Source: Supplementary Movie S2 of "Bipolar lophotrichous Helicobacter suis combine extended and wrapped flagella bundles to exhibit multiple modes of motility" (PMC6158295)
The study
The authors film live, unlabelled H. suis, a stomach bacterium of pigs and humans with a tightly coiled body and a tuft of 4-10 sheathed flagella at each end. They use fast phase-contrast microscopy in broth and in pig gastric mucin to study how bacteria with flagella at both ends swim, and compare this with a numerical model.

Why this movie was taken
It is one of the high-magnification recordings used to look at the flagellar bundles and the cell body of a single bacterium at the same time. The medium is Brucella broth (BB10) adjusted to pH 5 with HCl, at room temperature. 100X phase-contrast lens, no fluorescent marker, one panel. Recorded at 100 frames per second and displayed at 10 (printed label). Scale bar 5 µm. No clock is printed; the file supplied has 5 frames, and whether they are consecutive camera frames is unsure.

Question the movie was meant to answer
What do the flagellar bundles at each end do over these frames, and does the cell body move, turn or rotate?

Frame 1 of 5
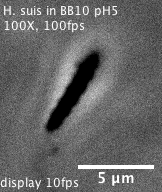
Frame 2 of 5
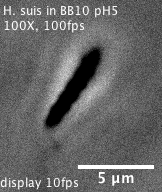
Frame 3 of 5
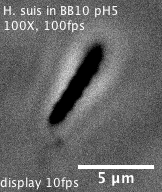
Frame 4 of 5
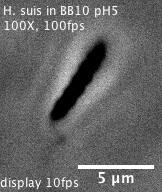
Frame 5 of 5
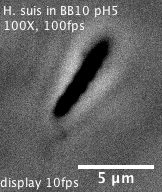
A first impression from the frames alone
The leading shoulder fades and returns within the clip, which suggests a cycle of about four frames in the leading third only. Seen: the shoulder is sharp in frame 1, softer in frame 2, nearly flat in frame 3, slight in frame 4 and clear again in frame 5. The oblique outline of the leading pole is also most alike in frames 1 and 5. The coil behind it stays nearly fixed along the body. Inference: one cycle per about four frames would be near 25 Hz if the frames are consecutive, or a faster rate aliased by 100 fps sampling (for example near 75 Hz). A wrapped bundle turning around a body that hardly rolls would do this, and it would be the only visible trace of the drive. Alternatives are an off-axis pole tip on a rolling body, or a small tilt out of focus. Five frames show only one possible cycle.

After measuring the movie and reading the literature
Bump on leading end marks wrapped flagella
In one swimming stomach bacterium, a bump on the flank of the front third flattens and comes back once within five frames while the coil behind it barely turns; this fits the wrapped bundle of flagella that the authors had already marked there, but it shows neither a cycle nor a rate.

H. suis can swim with its leading flagellar bundle folded back around its body. In this five-frame clip of one cell, the first reader saw a shoulder on the front third fade and return, and proposed a four-frame cycle driven by that bundle.

What failed comes first. No cycle is established: periods of 4, 5 or 8 frames and a plain parabola fit equally well, and a third of shuffled frame orders do as well with a free period. There is one excursion in one cell. Nor does it repeat cleanly: 1 of 14 still-coil window-ends in Movie S1 shows the full pattern, while 6 of 14 show end-localised change alone; S4 gave no testable still window and S5 could not be segmented. S4 also shows front-localised change while its tip fades. So change at one end of a cell is not specific to a wrapped bundle.

What is seen holds. The flank 66-74 px from the rear pole stands 2.19, 1.08, 0.99, 0.98 and 2.46 px beyond mid-body, against noise of 0.09-0.16 px. The shoulder is already low by frame 2, and it shifts as well as fades: its crest moves toward the pole (73, 78, 81 px), then one appears further back (69 px). Variation in the front third is 2.05-2.41 times that of mid-body, against 1.07-1.62 at the other end. Front width is steady, and the flanks tend to move oppositely (r = -0.65 to -0.49 by axis fit), which argues against defocus, moderately. The coil stays within 0.11 cycle, whereas similar tracking sees about 0.3 cycle per frame when the S4 cell rolls. An off-axis tip on a rolling body is therefore unlikely.

What is untested is the cause. The body is clipped to black and nothing is labelled, so bundle and cell wall cannot be separated. Rotation, its rate (25 or about 75 Hz) and its role as drive are inference; the model's 70-76 Hz rests on an assumed torque.

The source paper already holds the core. Fig. 1D prints these five frames as consecutive frames 7-11, with the W arrow on this shoulder in the first and last only. The text calls the wrapped bundle active and says the body does not rotate significantly. Nearest elsewhere: wrapped filaments turning around a slowed body in C. jejuni and at about 50 Hz on stuck P. putida.

Verdict: a real trace, in one cell, of what the authors had labelled; the cycle and rate are unsupported. The full 0.17 s recording, or faster filming with labelled flagella, would decide it.

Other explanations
1. Off-axis pole tip on a rolling body (about 7%). For: the tip moves sideways. Against: coil phase stays within 0.11 cycle, where a 25 Hz roll would step 0.25 per frame. A roll aliased near 100 Hz would hide, but would freeze the tip too.
2. Focus or tilt of the front (about 14%). For: S4 and end-localised change in 6 of 14 S1 window-ends. Against: steady front width and opposite flank motion, though the latter is only moderate.
3. One slow shift or flexing of bundle or body tip, not rotation (about 13%). For: a parabola fits as well as a period of 4. Against: the crest moves forward, then one appears further back.
4. Noise, threshold or axis artefact (about 1%): the shoulder change is many times the noise and survives every threshold and both axis fits tried.

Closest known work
PMC6158295 (source, opened): same cell, same frames, same reading. Left over: the measured front-third movement and near-still coil in 1 cell. PMC7332011 (C. jejuni, opened by passage): nearest other biology; bipolar, leading flagellum wrapped and still rotating around a slowed body; labelled, 400 frames/s. PMC5711944 (P. putida, opened by passage): wrapped bundle seen turning, about 50 Hz on stuck non-rotating cells, kymograph method; fluorescent, unipolar. PMC10058440 (review, opened by passage): restates the source. PMC12820085 (search abstract only, not opened): wrapping in narrow passages.

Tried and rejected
Period fits from 2.5 to 8 frames and all 120 frame orders: no preferred period. Coil phase: no roll beyond 0.11 cycle; the tracking does detect roll in S4 (median step 0.30 cycle per frame). Repeat test across S1, S4 and S5: 1 of 14 in S1, none testable in S4 or S5. Axis-fit test: ratio holds (2.05-2.41), flank correlation weakens to -0.49. Tail-bundle position in the body frame: search hit its window edge, so the authors' resting tail bundle was not checked. S4 frames 81-130: segmentation failed (median 55 px). S5: cell lost in the montage and unreliable in both automated runs.

